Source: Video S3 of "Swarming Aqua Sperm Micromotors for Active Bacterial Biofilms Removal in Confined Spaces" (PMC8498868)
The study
The authors use sperm from North African catfish (Clarias gariepinus) as biological micromotors ("spermbots") and test how they interact with biofilms of three bacteria, Pseudomonas aeruginosa, Staphylococcus aureus and Enterococcus faecalis. Water is added to start sperm motility.

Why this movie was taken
It is the S. aureus case, according to the label in the frames. Biofilms were grown in Petri dishes (24 h for the interaction tests); freshly collected sperm were spread over the biofilm and ultrapure water was added. Filmed on a Nikon inverted microscope with a 100X objective and a Basler CMOS camera; no stain or fluorescent marker is mentioned for the videos. The paper gives S. aureus cells as about 1 µm, sperm heads as about 1.5-1.9 µm and tails as over 10 µm. Single panel; scale bar 10 µm. The coloured bacteria-and-sperm drawing at upper left is an added cartoon, not data. Frame interval, playback speed and the moment of adding sperm or water are not given; no clock is printed.

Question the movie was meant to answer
What happens, if anything, to the S. aureus biofilm when catfish sperm and water are added, and how do the sperm behave there?

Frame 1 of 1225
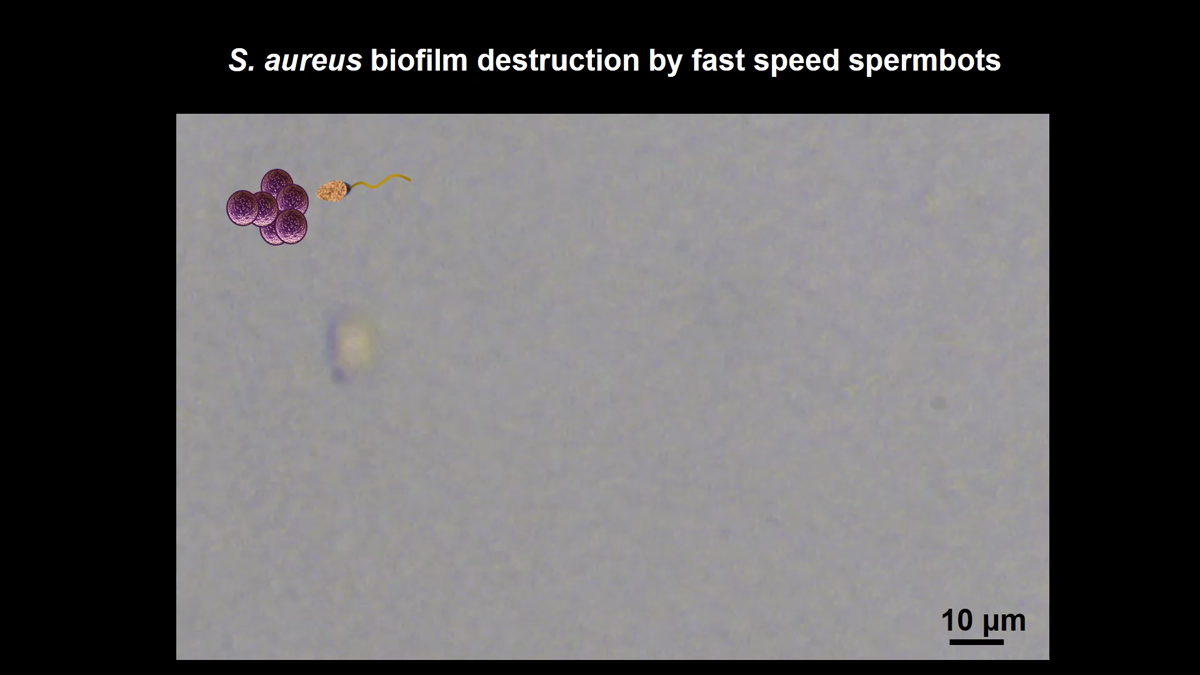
The system pairs a sessile bacterial community with a short-lived swimmer. *S. aureus* is a coccus about 1 µm across with no flagella. In its biofilms generally, dividing cells stay clustered in a self-made matrix of polysaccharide, protein and extracellular DNA (PMC13584710) that glues them to each other and to the surface. Catfish sperm are built for external fertilisation: they stay quiescent in seminal fluid, and the osmotic drop on contact with fresh water switches on dynein-driven flagellar beating, which in freshwater fish typically lasts only a minute or so before ATP and osmotic damage limit it. The experiment asks whether that beating, pushing on the matrix directly or through the fluid it stirs, can loosen the biofilm. Because the cocci cannot swim, their displacement would have to come from sperm, bulk flow or Brownian motion.

At this moment neither partner can be identified with certainty. A faint, fine grain fills the view and may be a packed layer of cocci and matrix that is not sharply focused. No sperm is recognisable; in the same study's movie of sperm in water alone the heads show as small specks and tails are hardly ever resolved, so a missing tail says little. The only distinct object is a blurred body roughly 8 by 13 µm, too large for one coccus or sperm head. Bodies of similar size also occur in the sperm-only movie, so it may have come with the semen rather than from the biofilm.

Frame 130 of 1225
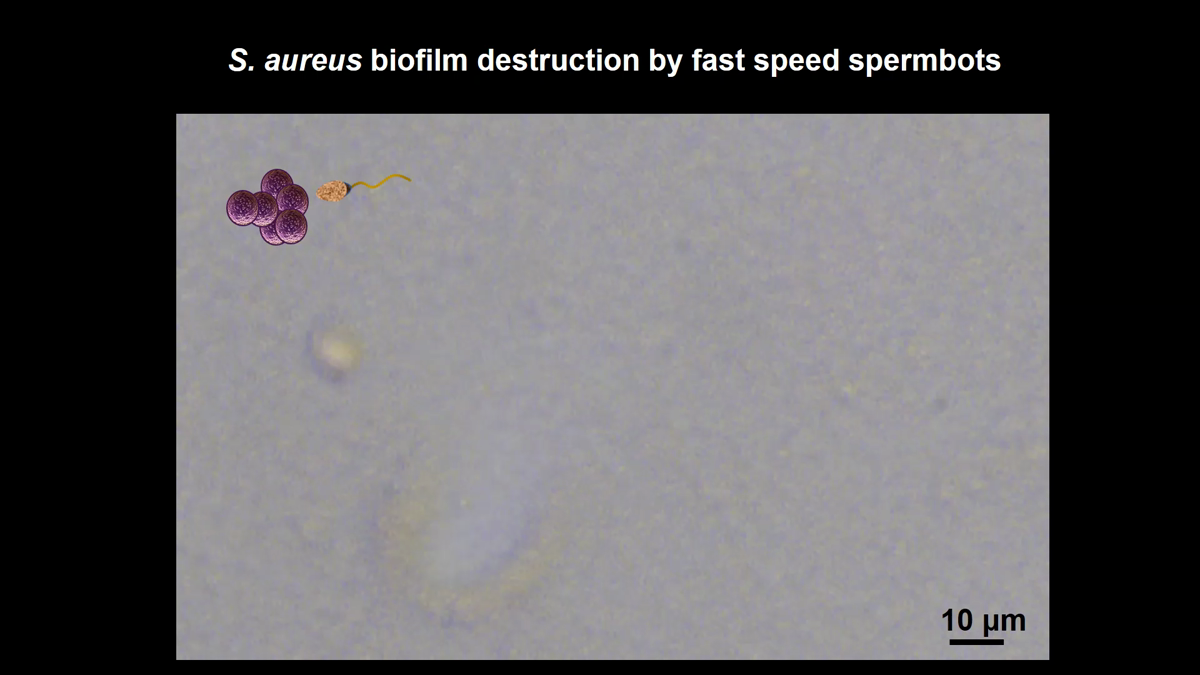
A local patch of the presumed biofilm gives way while the layer around it holds. A faint smooth area appears around frames 52-58. It lengthens as a narrow tract, its tip advancing close to 1 µm per frame at first, and also widens, reaching about 45 by 24 µm with a blunt end by frame 130, with diffuse material banked around its leading end and sides. That order suggests a soft, deformable layer being pushed aside, with cocci and matrix piling up at the margin rather than dissolving in place. Elsewhere the fine grain keeps most of its pattern over nine frames, as cells held in a matrix should, so it is probably the biofilm itself.

The driver is not visible. The tract is more than ten times wider than one sperm head, so a group of sperm outside the focal plane, or the flow they stir, is a plausible guess. Flow from the added water, or a large defocused body drifting in, would also fit. The nearby blurred body shifts only about 2 µm from frame 43 on, and the grain does not slide, which argues against field-wide flow.

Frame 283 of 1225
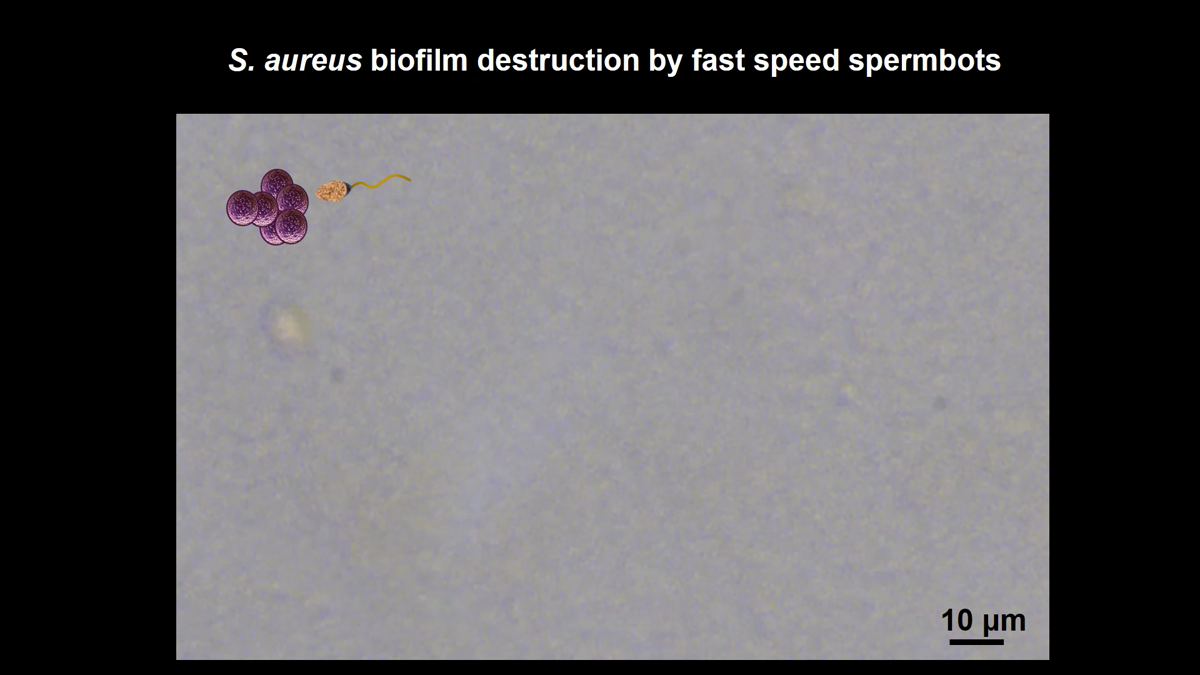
The opened tract partly relaxes but does not close. Its contrast against the surrounding layer falls to roughly 60% of its peak, its blunt tip draws back a few micrometres, and the banked material fades until the margin is soft, yet the pale tract is still recognisable at frame 283. A layer that rebounds only partly behaves as a soft viscoelastic material would: some of the displaced cocci and matrix may recoil or creep back while part of the gap remains. Brownian mixing of 1 µm cocci would take minutes to refill a 20 µm gap, so recoil or slow flow is more probable unless playback is accelerated. A defocused structure slowly leaving the focal depth would also fade like this.

The rest of the layer still keeps its fine pattern from one moment to the next, so there is no general loosening. The blurred body drifts about 9 µm away from the tract, so it is not firmly anchored and some slow flow may be present above the layer. No sperm can be identified, so the driver remains unknown.

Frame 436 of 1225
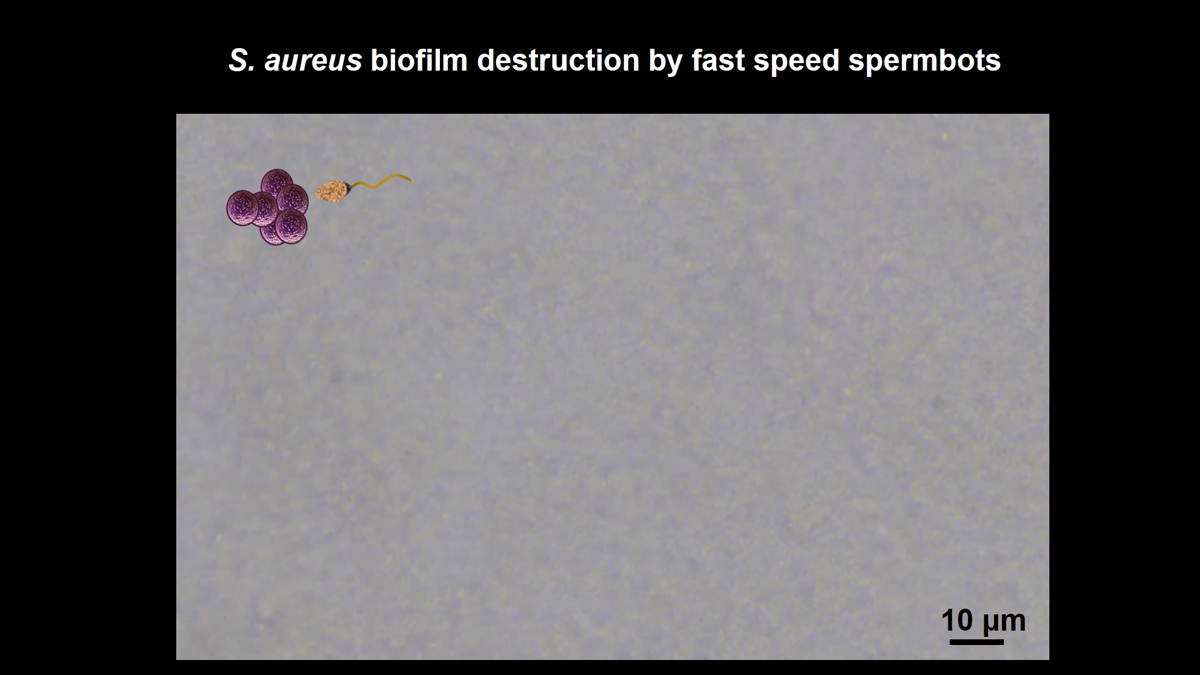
The layer begins to lose its hold on its cells late in this interval. Until about frame 385 the fine grain keeps most of its pattern over nine frames, as matrix-held cocci should. From about frame 400 that pattern starts to scramble without the layer sliding: it fades first in the half containing the old tract and more slowly on the far side. Cells or matrix are therefore being jostled in place. Sperm starting to work in or just above the layer would do this, and so might softening by the added water; the movie does not show which. A slow change of focus could also contribute.

The old tract becomes fainter, to about a quarter of its peak contrast by frame 436, which now may mean blending into a loosening layer rather than recoil alone. The blurred body is carried more than 10 µm farther from the tract and fades to almost nothing; steady drift with fading suggests an unanchored body leaving focus, since nothing is seen spreading from it. Small dark spots stay fixed, but they may be dirt on the optics.

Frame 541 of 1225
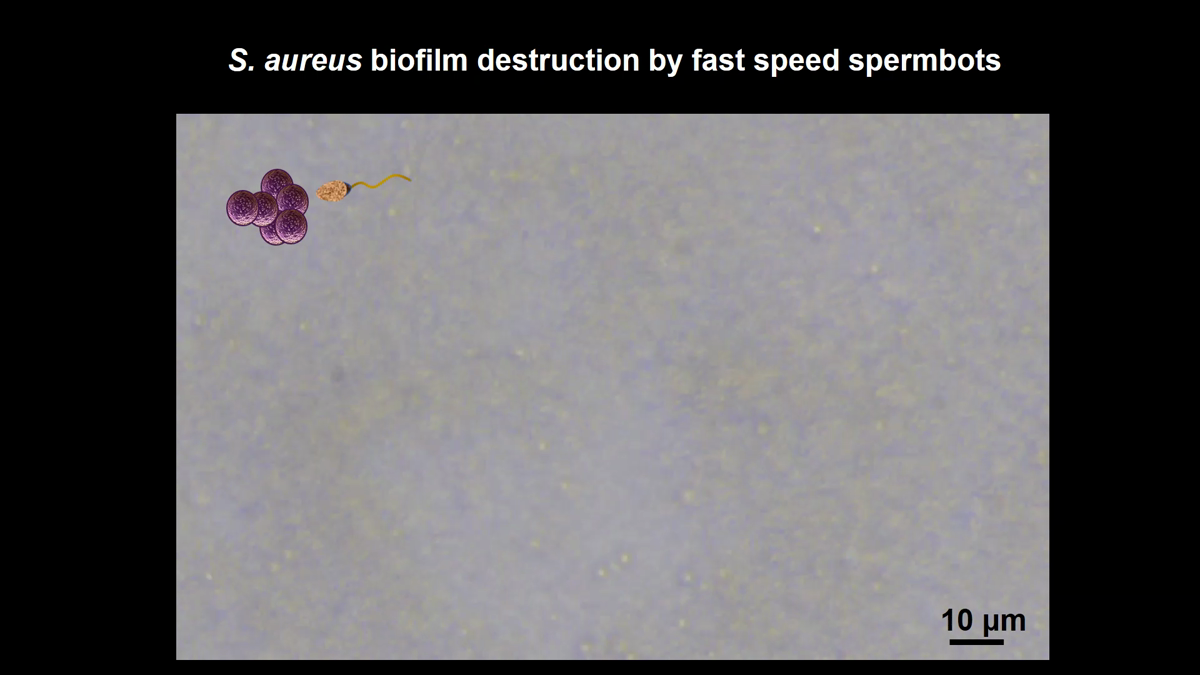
The layer's fine pattern breaks up completely, and then everything in view slides. By about frame 460 the grain is unrecognisable after nine frames, while the layer has hardly moved, so the cells are loosened in place first. The whole view then shifts in two rapid steps, about 45 µm around frames 463-478 and almost 90 µm around frames 481-493. A cell-poor patch with a darker bank on one side is carried in with the second step; it does not open here. It then holds its place and broadens until about frame 523, before sliding some 45 µm more by frame 541. Widely separated parts of the view shift by nearly equal amounts in the steps that could be compared, which points to the stage, the dish or a whole sheet moving, rather than to local pushing. The place seen now is therefore not the place seen earlier.

Specks about 1 µm across are now resolved, several in a row inside the patch. They may be cocci, but sperm heads in the same study's sperm-only movie look equally wide at this magnification, so they could be arriving sperm. No tail is resolved, which that movie hardly ever shows either.

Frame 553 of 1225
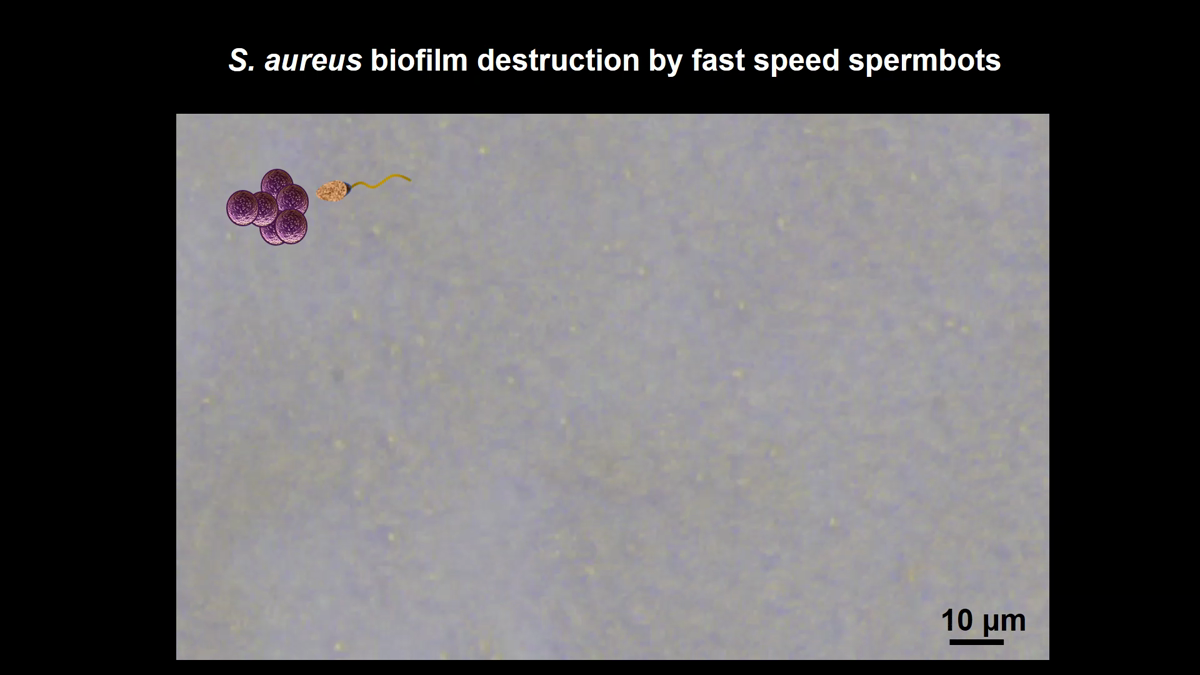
The thinned patch and everything around it are carried together; nothing new is torn open. The smooth area, its darker bank and the specks shift about 31 µm in one direction, and most well-matched parts of the view move by nearly the same amount. A short row of specks inside the patch keeps its spacing at first while moving with it, so these cells are riding along, held or resting in the same material. Fluid flowing past a surface would shear the view more, so the stage or dish moving under the layer, or a detached sheet sliding, is the likelier reading. The unmoving dark spots are then dirt on the optics.

The fine grain still changes from one moment to the next even after this shared shift is allowed for, so smaller movements continue inside the sliding material. Cocci have no flagella and cannot make such movements themselves; sperm among them, or fluid the sperm stir, could. Specks as narrow as these could be either cell, and their source is not shown.

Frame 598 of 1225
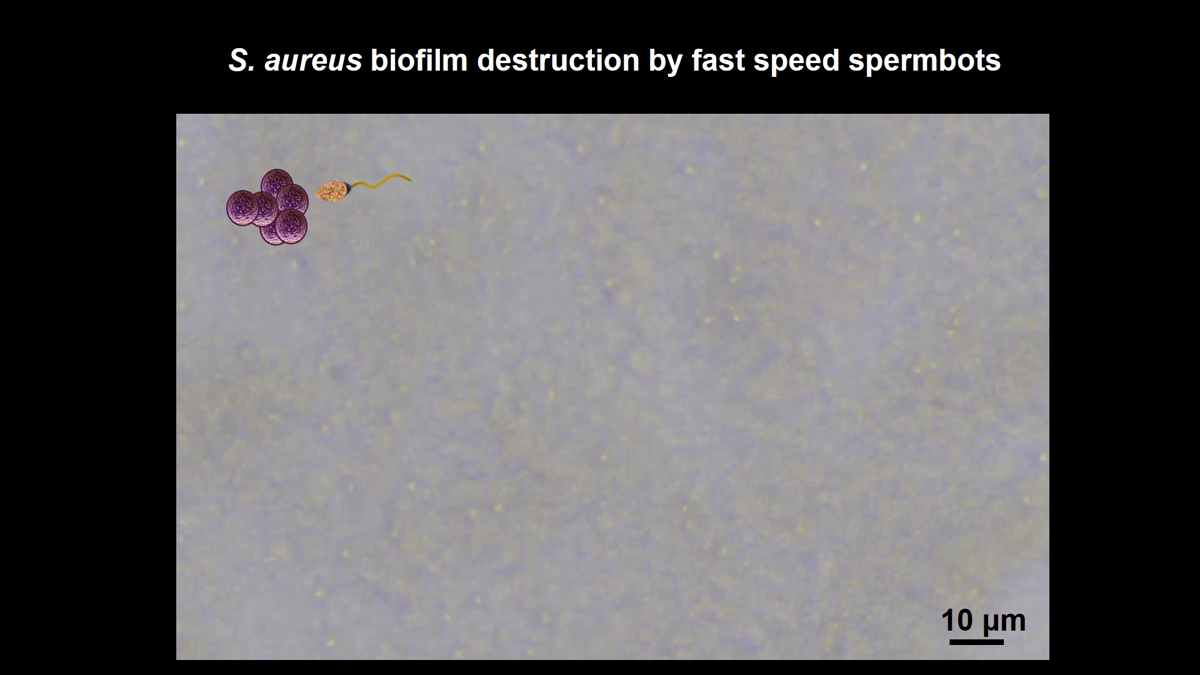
The sliding stops, and the layer still does not settle back to a fixed pattern. The material moves about 19 µm farther until near frame 568 and then stands still. Its pale and darker zones keep their places through to frame 598, so they are real differences in how much material lies there. Within these stationary zones, however, the fine grain and the cell-sized specks are reshuffled every few frames. Bulk flow would carry the zones along too, so the agitation must be local. Brownian motion would shift a free coccus only about a micrometre in a second, so unless playback is sped up, swimming sperm, or cocci stirred by them, are the most plausible source; no sperm can be identified to prove it.

The specks also become clearly more numerous, by roughly 40%, mostly as singles with a few close pairs. Cocci freed from the layer would add specks like this, but so would sperm arriving from above or cells rising into the focal plane. In width they match both cells.

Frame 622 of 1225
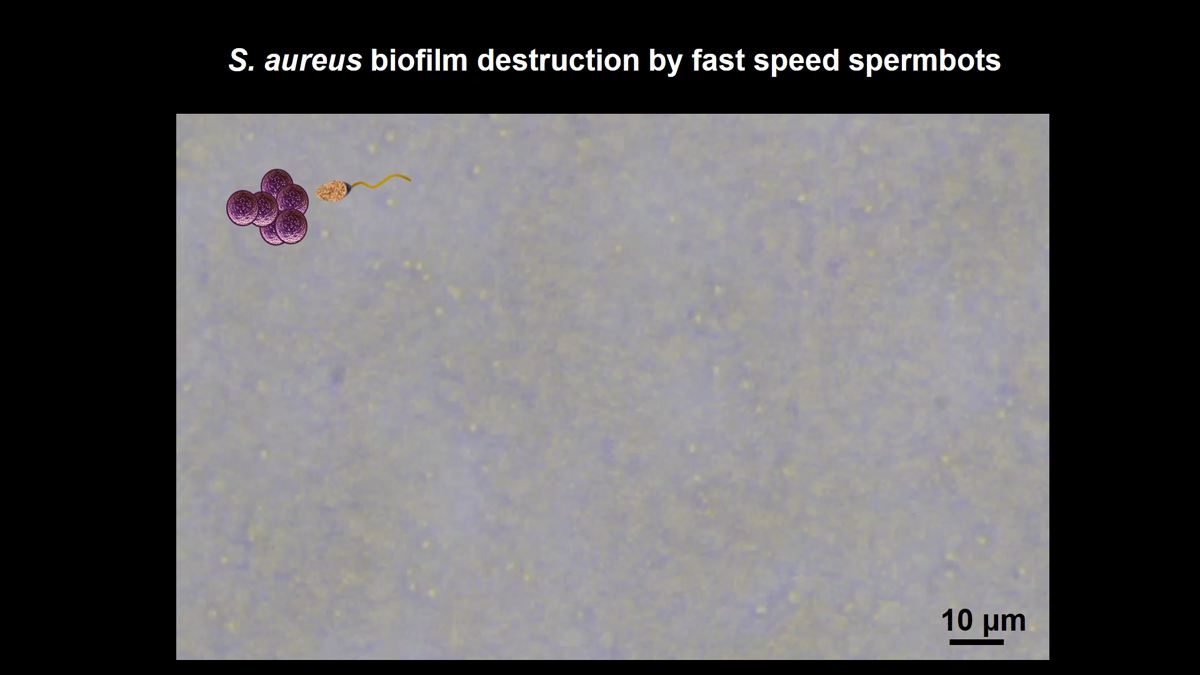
The whole view sweeps once more and then settles into a slow drift the other way. Between frames 598 and 610 the pale and darker zones shift about 55 µm together, in nearly the same direction as before. From about frame 610 they creep back at a few tenths of a micrometre per frame. Abrupt shared steps fit movement of the stage or dish better than sperm action; the slow return could be residual flow or a loosened sheet being carried. Different material is again in view, so the change in zones here is not opening or closing of a biofilm.

Specks about 1 µm across stay in roughly similar numbers, so this interval shows neither a burst of release nor a clearing. Most cannot be matched a few frames later even once the slow drift begins, whereas the broad zones can. The small cells therefore move on their own or are stirred locally, rather than simply riding the drift. They could be sperm heads, loose cocci, or both, since the two are nearly the same width here and tails are not resolved.

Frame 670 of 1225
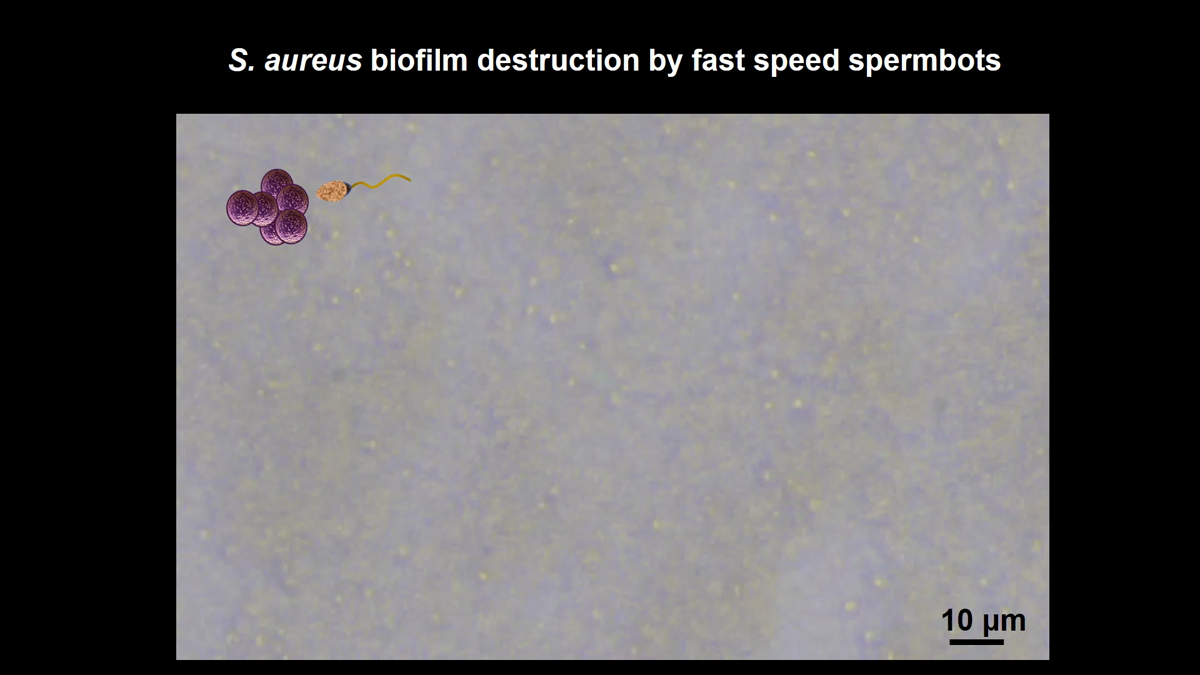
The loosened material drifts steadily, and a third cell-poor area is carried into view with it. Over this interval the broad zones move about 25 µm together toward the cartoon's side of the view. The pale area crosses the opposite edge by about frame 658 and is about 20 µm wide with a blunt end by frame 670. It arrives with the drift instead of opening in place, so its origin lies outside the view. At least two cell-sized specks lie in or over it, so it is not empty through the whole depth.

The specks become more numerous by about a quarter. Only about one in ten is still within 1 µm of its place three frames later, and they share no common direction, although the broad zones shift only 1-2 µm in that time. In the same study's movie of sperm in water alone, similar specks scatter this much early on, partly in a shared flow, and mostly stay put later. Swimming sperm heads, or cocci stirred by them, would explain this; the two cannot be told apart here.

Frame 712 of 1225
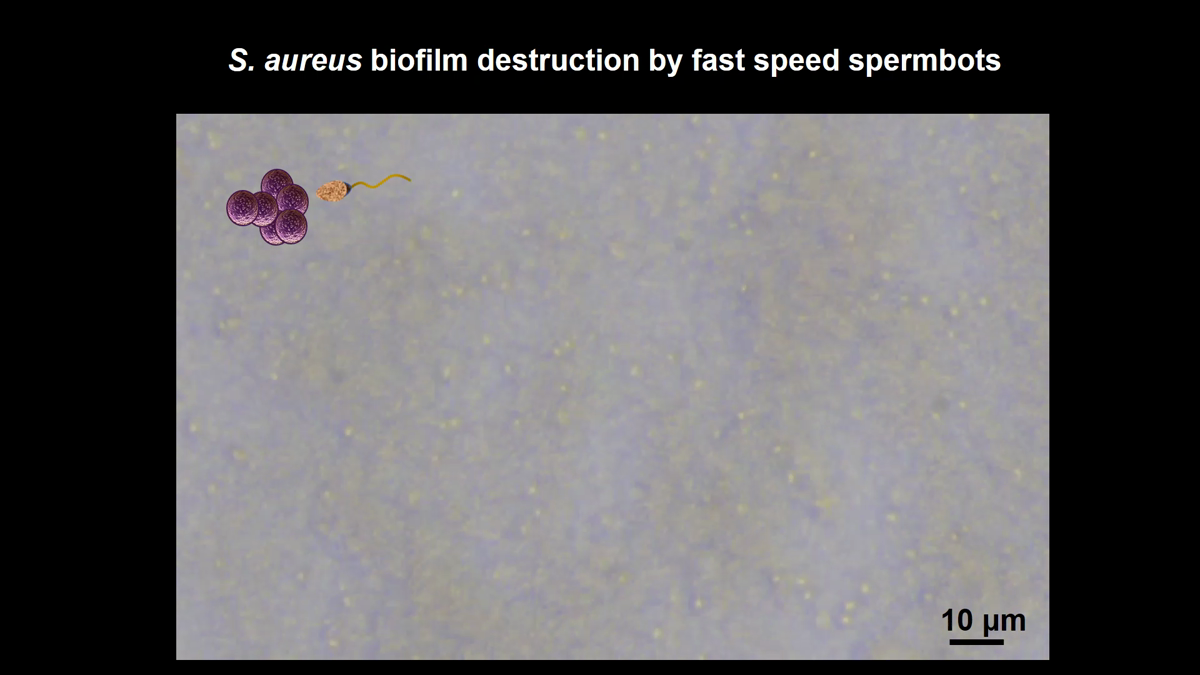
The third cell-poor area is carried farther in and draws out into a tract, without any tearing. The broad zones drift about 26 µm over this interval, and the pale area moves with them. By about frame 691 it is a longer, softer-edged tract, and at frame 712 it is still distinct beside a broad, darker band that probably holds denser cocci and matrix or defocused material. The contrast between the two is as strong as before or stronger, so the material is not being evened out. Stretching along the direction of drift fits a soft, loosened sheet or thick suspension being gently sheared.

Several cell-sized specks lie within the pale tract, including a close group near its lower part, so it is thinned rather than cell-free. Specks increase slightly across the view and continue to change places every few frames, unlike the zones that carry them. That difference is expected if many are swimming sperm, or cocci they knock about. No single swimmer can be followed, because specks are crowded and resemble one another.

